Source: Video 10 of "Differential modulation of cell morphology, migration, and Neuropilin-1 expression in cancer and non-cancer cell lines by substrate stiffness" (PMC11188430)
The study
The authors grow human tumoral and non-tumoral cell lines on polyacrylamide hydrogels of different stiffness (0.15, 3.43 and 80 kPa) coated with poly-L-lysine, and examine cell shape, migration and the receptor neuropilin-1 (NRP1).

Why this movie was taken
It belongs to the NRP1 knockdown experiment in PC-3, a metastatic human prostate cancer line. Cells were transfected with NRP1 siRNA (20 or 30 pmol), reseeded after 24 h on 80 kPa gels and filmed 48 h later. The file has no caption; the text cites SV-9 and SV-10 together, so this is most likely an siRNA-NRP1 culture, but the dose is not given and a control culture cannot be ruled out. Single-panel phase contrast, no fluorescent marker. Methods: one image every 20 s for 2 h 30 min, which fits the 450 frames. No clock or scale bar is visible in the frames supplied.

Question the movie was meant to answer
How do these cells behave on a stiff gel, do they migrate, and what kinds of membrane protrusion (blebs, pseudopodia or both) do they form?

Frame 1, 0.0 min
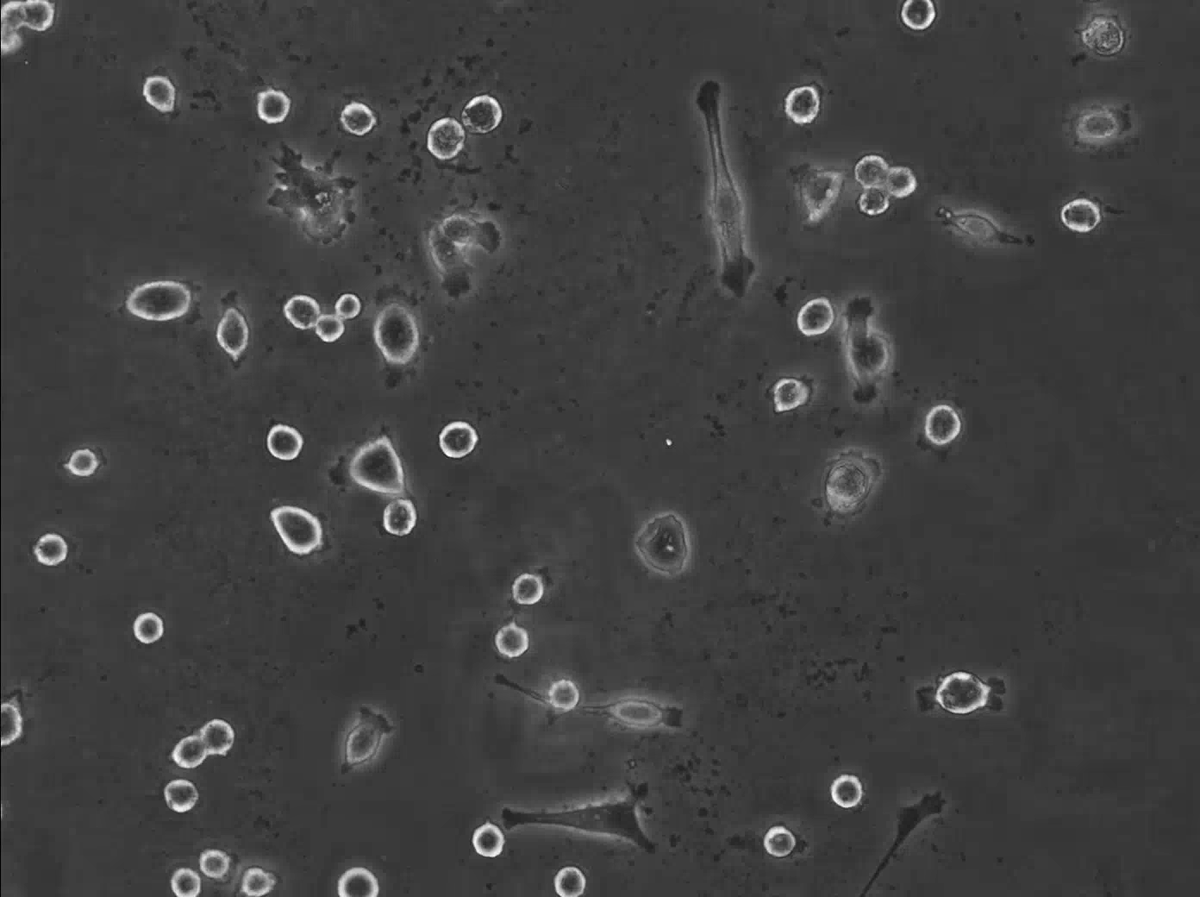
The system is a sparse population of PC-3 prostate cancer cells deciding, cell by cell, how to hold and push against a stiff gel. Poly-L-lysine binds the negatively charged cell surface without directly engaging integrins, so firm traction probably depends on matrix proteins that the cells secrete or adsorb from serum. In other cells, actin polymerization drives flat pseudopodia, whereas myosin contraction raises internal pressure and pushes out blebs where membrane detaches from the cortex. NRP1, a co-receptor for semaphorins and VEGF, also influences integrin trafficking and adhesion elsewhere. Its knockdown, the likely condition here, could therefore shift the balance between these modes.

At the start, the population is strongly mixed. Many cells are rounded and tall, shown by their bright phase halos, so they are weakly spread; some could be mitotic or dying, which one frame cannot settle. Others have polarized into spindles whose phase-dark, fan-like ends are probably thin adherent lamellae, and a few have spread with ragged margins. Several round or oval cells, including one with dark lobes on opposite sides, already extend thin protrusions at the base. Small bumps on some cells might be blebs, but only growth and retraction over time can show that, or whether any cell migrates.

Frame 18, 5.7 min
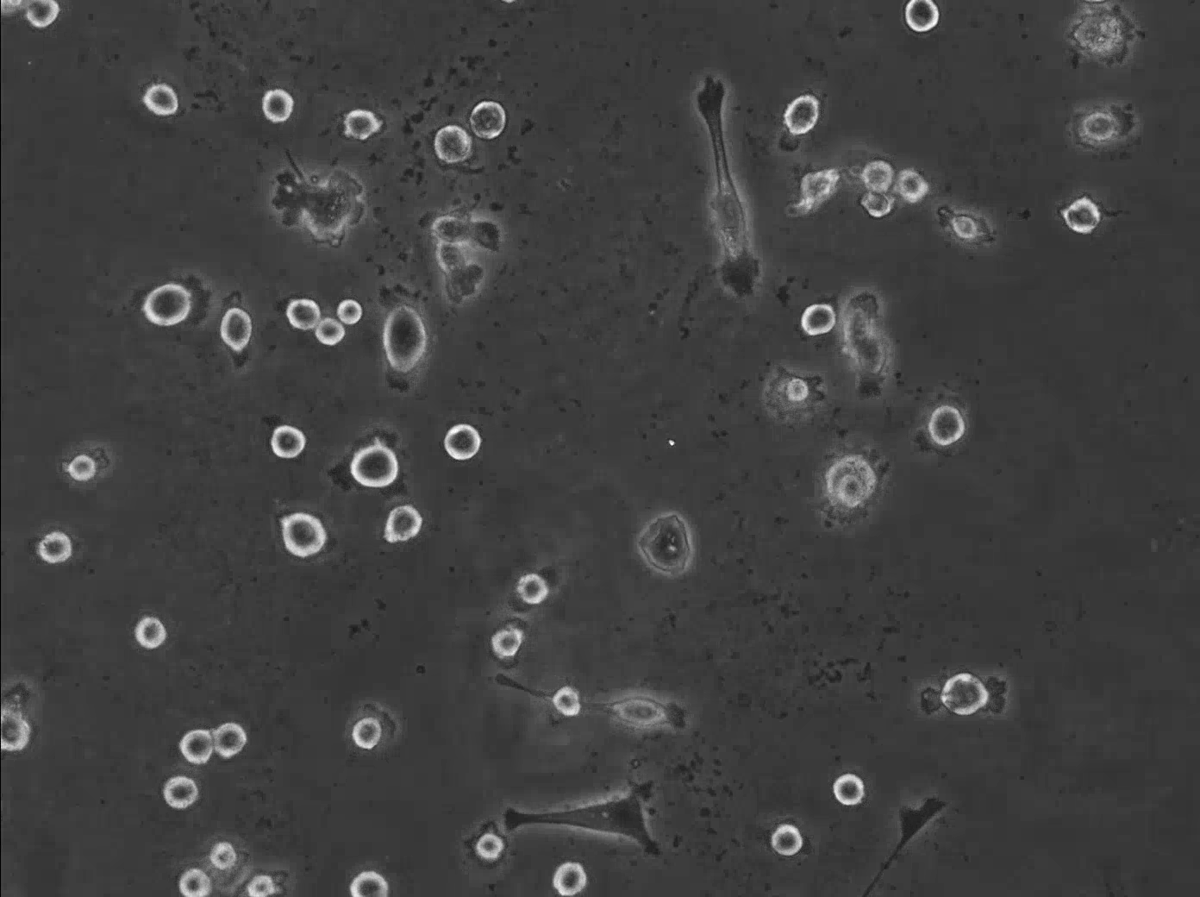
The cells are remodelling their attachment within minutes, with cell-body rounding and peripheral spreading running side by side. Two elongated or angular cells become nearly round over the interval, yet both keep dark, thin lamellae at their bases, and the oval one's fringe enlarges on one side. Their bodies are therefore withdrawing without full detachment, probably because actomyosin tension shortens them while actin polymerization still drives the flat edge. A short spindle also rounds up, mostly after 3.7 min, suggesting that its end adhesions gave way.

Other cells go the opposite way. One bright, compact cell loses its halo within about 3 min, then shows a ragged skirt around a small bright centre; this fits rapid spreading, although collapse of a damaged cell could look similar at first. The longest spindles barely change, so their adhesions appear more stable. The visible protrusions are mainly pseudopodial; convincing bleb cycles and sustained migration are not yet evident.

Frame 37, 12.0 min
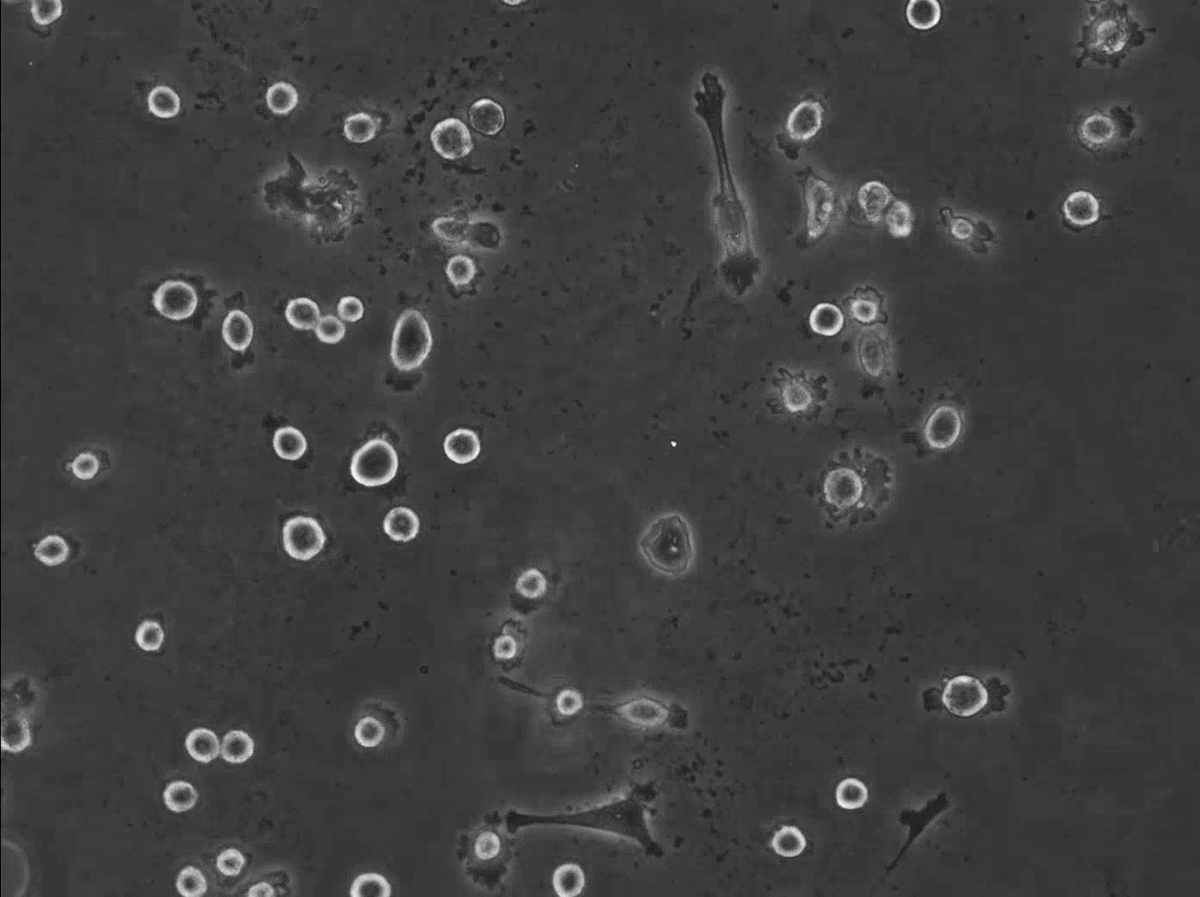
Several cells now combine a contracted, rounded body with a thin adherent skirt. The cell that lost its halo earlier keeps its centre while its fringe reorganizes into radial lobes, which favours live spreading over collapse. A broader neighbour follows from about 7.7 min: its body condenses as phase-dark, petal-like lobes form around it. These lobes are flat and persist over minutes, so they look like actin-driven pseudopodia rather than blebs. Extending in all directions gives the cells anchorage but no net travel, probably because no single front dominates.

Two crowded groups each resolve into a compact round cell beside a partner, one by 6.7 min and the other by about 8.7 min. Overlapping cells pulling apart and late separation of daughters both remain possible. Near the long spindle, three rounded bodies come to look like two, but an outline stays visible inside one of them, so one cell has probably slid over or under another. One thin spindle shortens its tail with little frontal advance, suggesting rear release; sustained migration is still unproven.

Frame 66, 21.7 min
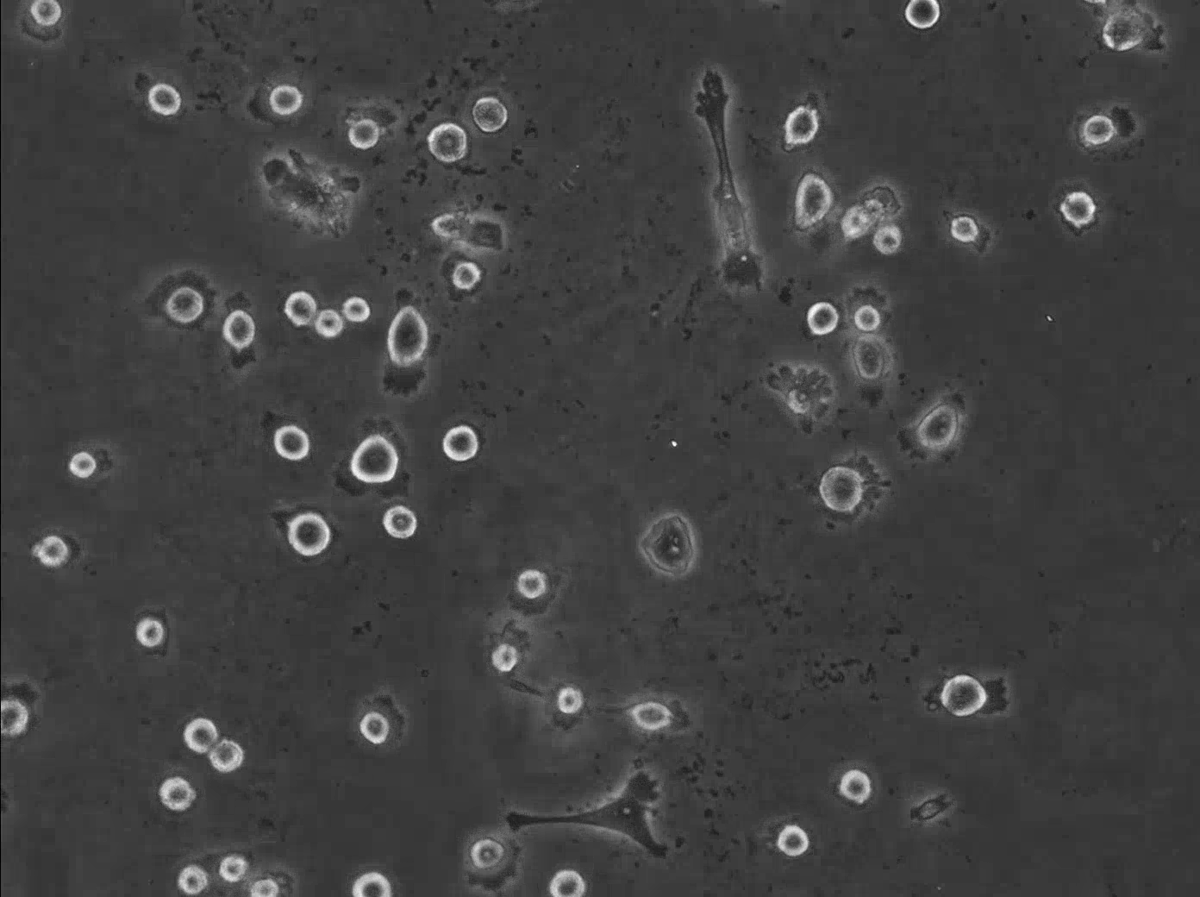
The radially spread cells are now breaking symmetry. In the lower of the two petal-fringed cells, lobes on one side withdraw by about 15 min, leaving comb-like lobes opposite a larger, rounder body. From about 16.7 min, its neighbour gathers its lobes into a fan with the body at the opposite edge. The unequal fringe fits protrusion persisting on one side while contraction or weaker adhesion clears the other, a probable step toward a front and rear. Yet the bodies barely move, so this is polarization without demonstrated migration. The overlapped cluster near the long spindle separates again into three cells, one of them spread as a thin sheet, so those cells had overlapped rather than fused.

Attachment is failing elsewhere. The small thin spindle keeps its long tail until 16.7 min, then draws it in by 18.4 min and becomes a short, ragged remnant; such abrupt shortening suggests adhesions yielding to stored tension, with injury also possible. A crescent-shaped cell rounds up, mostly after 20 min. The long spindle stays anchored while one end lobulates and compacts. Clear blebbing cycles remain unresolved.

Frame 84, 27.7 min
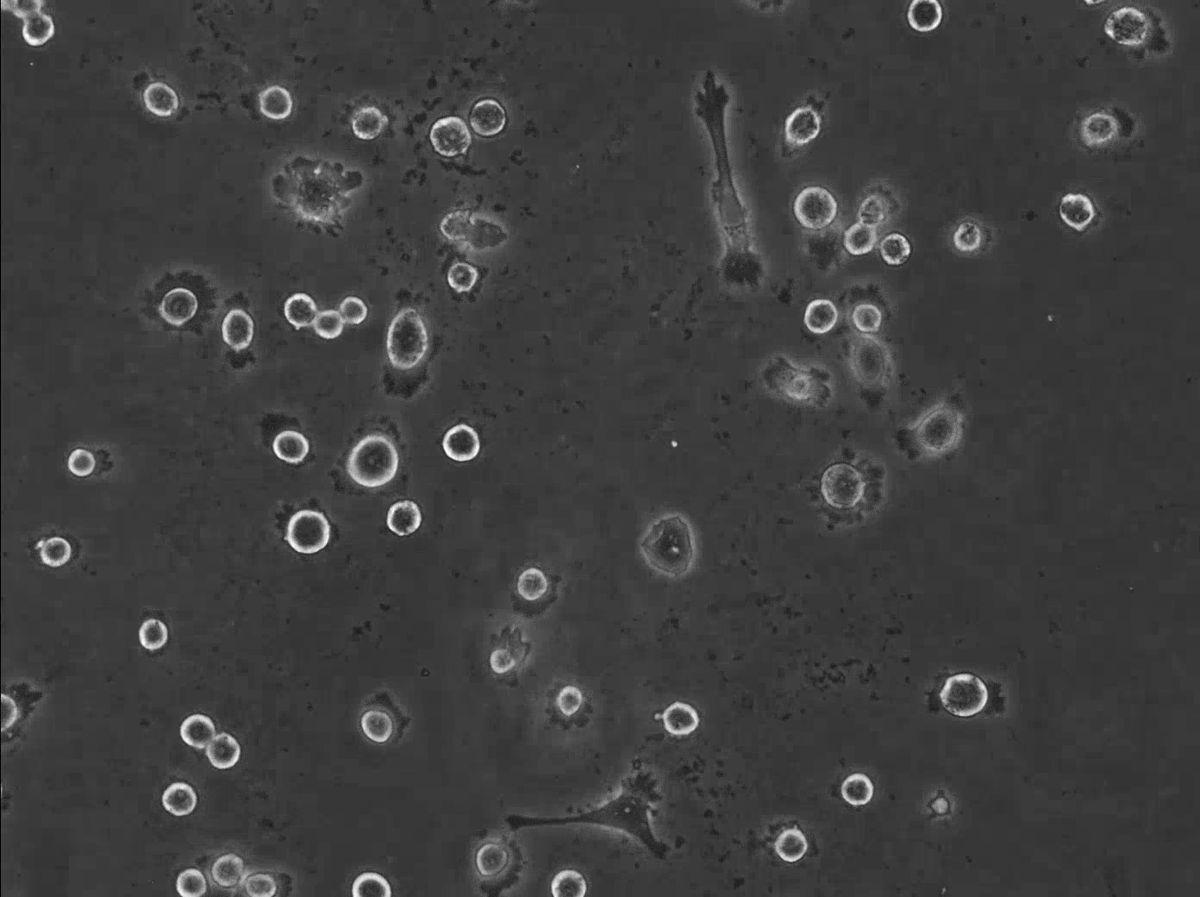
Attachment is turning over unevenly, and one cell now shows how stored tension can move a body without sustained crawling. The tapered cell above the triangular spindle keeps a long tail until 22.7 min, then recoils into a ball by 23.7 min. Its body jumps about 0.8 diameter away from the tail, more than half of that within 40 s, and hardly moves afterwards. A dark process beside a neighbour, roughly in line with that tail, vanishes in the same minute, so both may have been parts of one tether. Actomyosin tension probably broke its adhesions. A small bright bead appears at about 25.4 min on the tail side, clear of the body, and is drawn toward it until it touches the margin by about 27.5 min. It starts away from the cell and moves inward, so it is most likely a remnant of tail membrane being reeled in rather than a bleb growing out.

That neighbour instead develops a lobed fan on one side. The fan-shaped cell from before becomes elongated with fringes at both ends, so its polarity was transient rather than a committed front. Another tapered cell rounds by about 24.7 min, yet keeps a basal lamella. The large spindles stay anchored.

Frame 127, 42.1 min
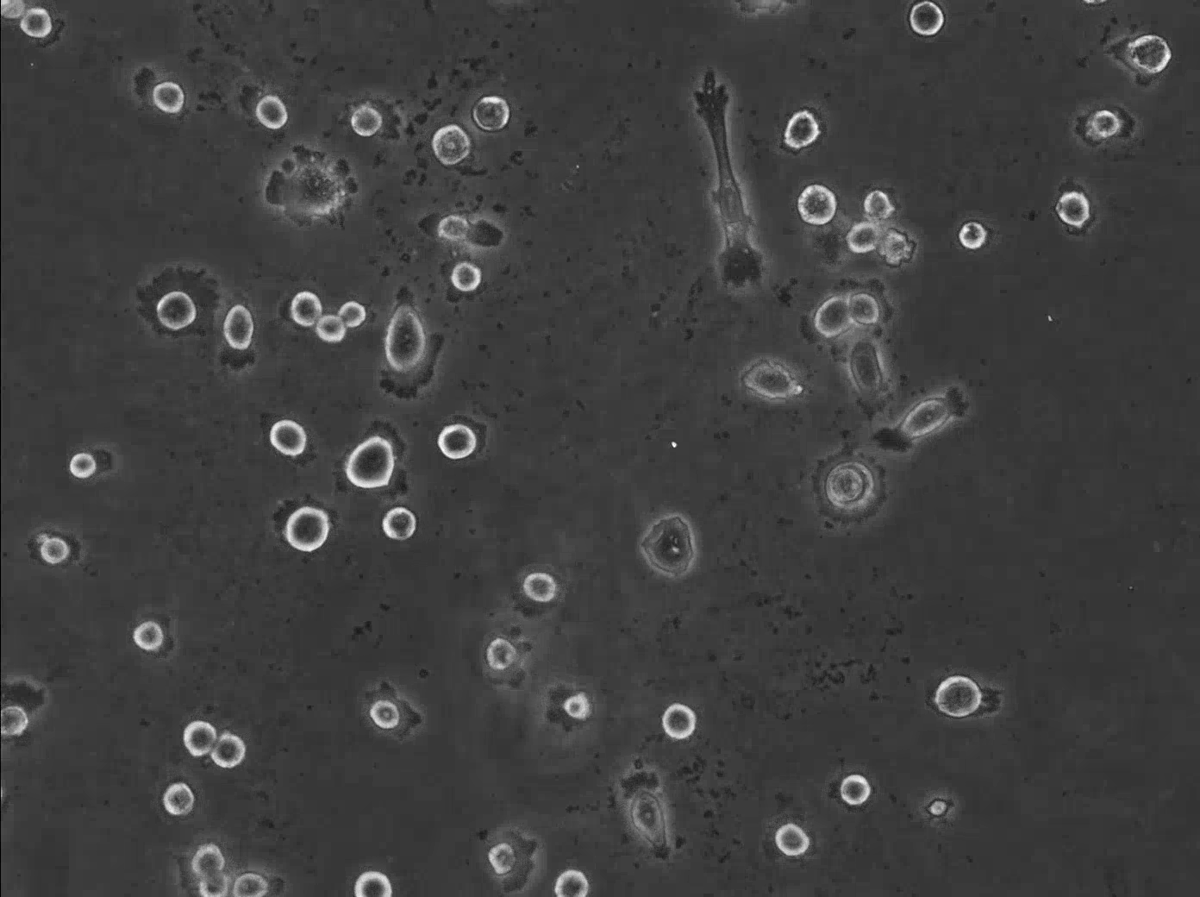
Stored tension has now overcome the triangular spindle's attachment. It keeps its long process until about 33.7 min, then loses it within about 20 s and collapses into a compact body within a ragged fringe, later becoming an upright oval with lamellae at both ends. The abrupt loss suggests that actomyosin pulled weakened adhesions free while actin polymerization soon rebuilt an edge. The other large spindle stays anchored.

Polarity remains changeable. A broad cell near the crowded group narrows and holds opposing pseudopodia from about 34.7 min, a tug-of-war that yields little travel, while its petal-fringed neighbour returns to an all-round skirt.

The cell near the upper-right corner is the best migration candidate so far: its body shifts gradually by about one diameter, ending with a tapered rear, though passive recoil along its attachment remains possible.

The bead beside the recoiled cell is taken into the body by about 29 min, as expected if it was leftover tail membrane. A small clustered cell dims, then becomes lumpy; blebbing, spreading or injury could explain this.

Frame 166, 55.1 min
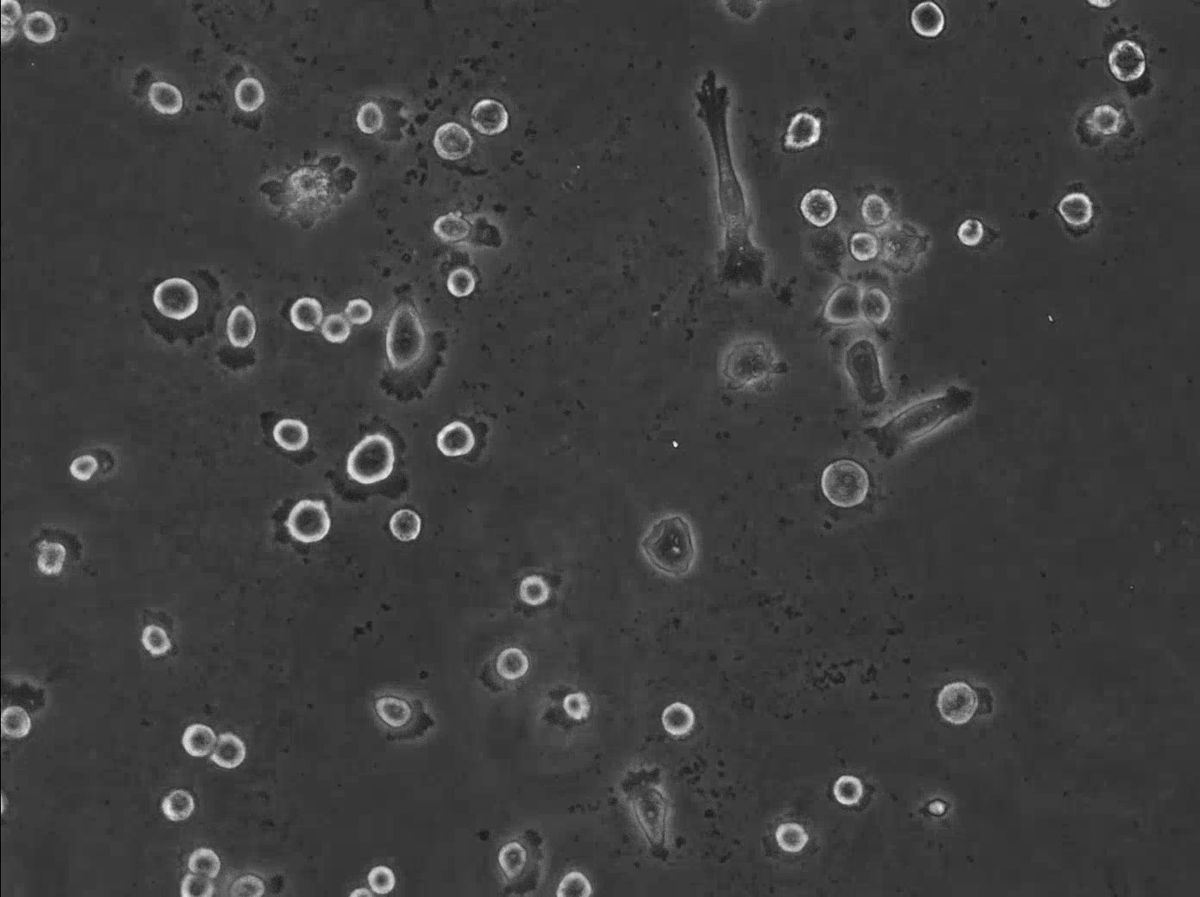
The cells keep protruding while their direction changes, and one now gives better evidence of locomotion. The small cell above the granular petal-fringed cell holds an off-centre lamella until about 50.8 min, then its body moves roughly one diameter onto that side. Protrusion leading body suggests a short crawling step, though contraction toward an anchored edge could look the same. The upper-right migration candidate instead drifts back toward its earlier tapered process, weakening the case for sustained migration.

Spreading and withdrawal remain reversible. The lumpy clustered cell flattens into a ragged sheet, mostly after 46.4 min, so injury looks less likely than spreading, perhaps after a blebbing phase. An oval neighbour also loses its smooth outline and spreads raggedly, while the two-ended cell beyond it lengthens and flattens. Nearby, the round cell with the broad skirt withdraws it by about 52.8 min. The left petal-fringed cell's skirt shifts to the opposite side, probably as new pseudopodia outcompete old ones. The long spindle stays anchored.

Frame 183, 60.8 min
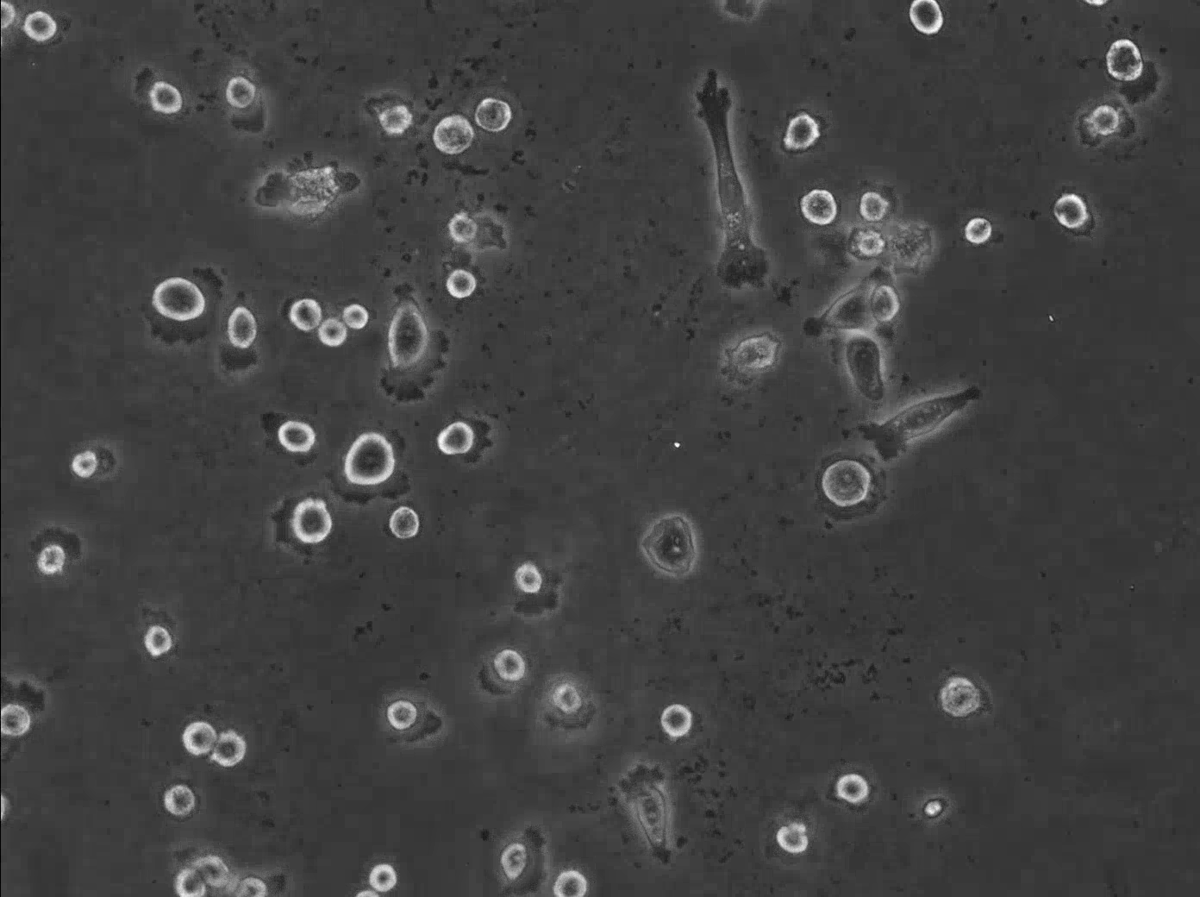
Cell bodies are shifting over their own basal lamellae, so net displacement stays short even where protrusion and contraction look coordinated. The small cell beside the round pair starts with a lamella on the side facing the pair, and its body moves about one diameter onto it, mostly by 57.1 min. Its fringe then lies mainly on the opposite side, so this looks like repositioning within one footprint, probably actomyosin pulling the body toward whichever edge holds best. The cell with the side lamella below it likewise withdraws its tapered end and rounds up near its lamella.

Spreading continues elsewhere. One of the two touching domed cells in the crowded group flattens and extends a dark, pointed pseudopod away from its partner, clearest by 60.8 min. A small cell above the lower spread spindle dims as its fan widens, fitting new adhesion. The granular petal-fringed cell repeatedly remodels its lobes, ending with two opposing ones and little travel. No bleb cycle is resolved, and the long spindle remains anchored.

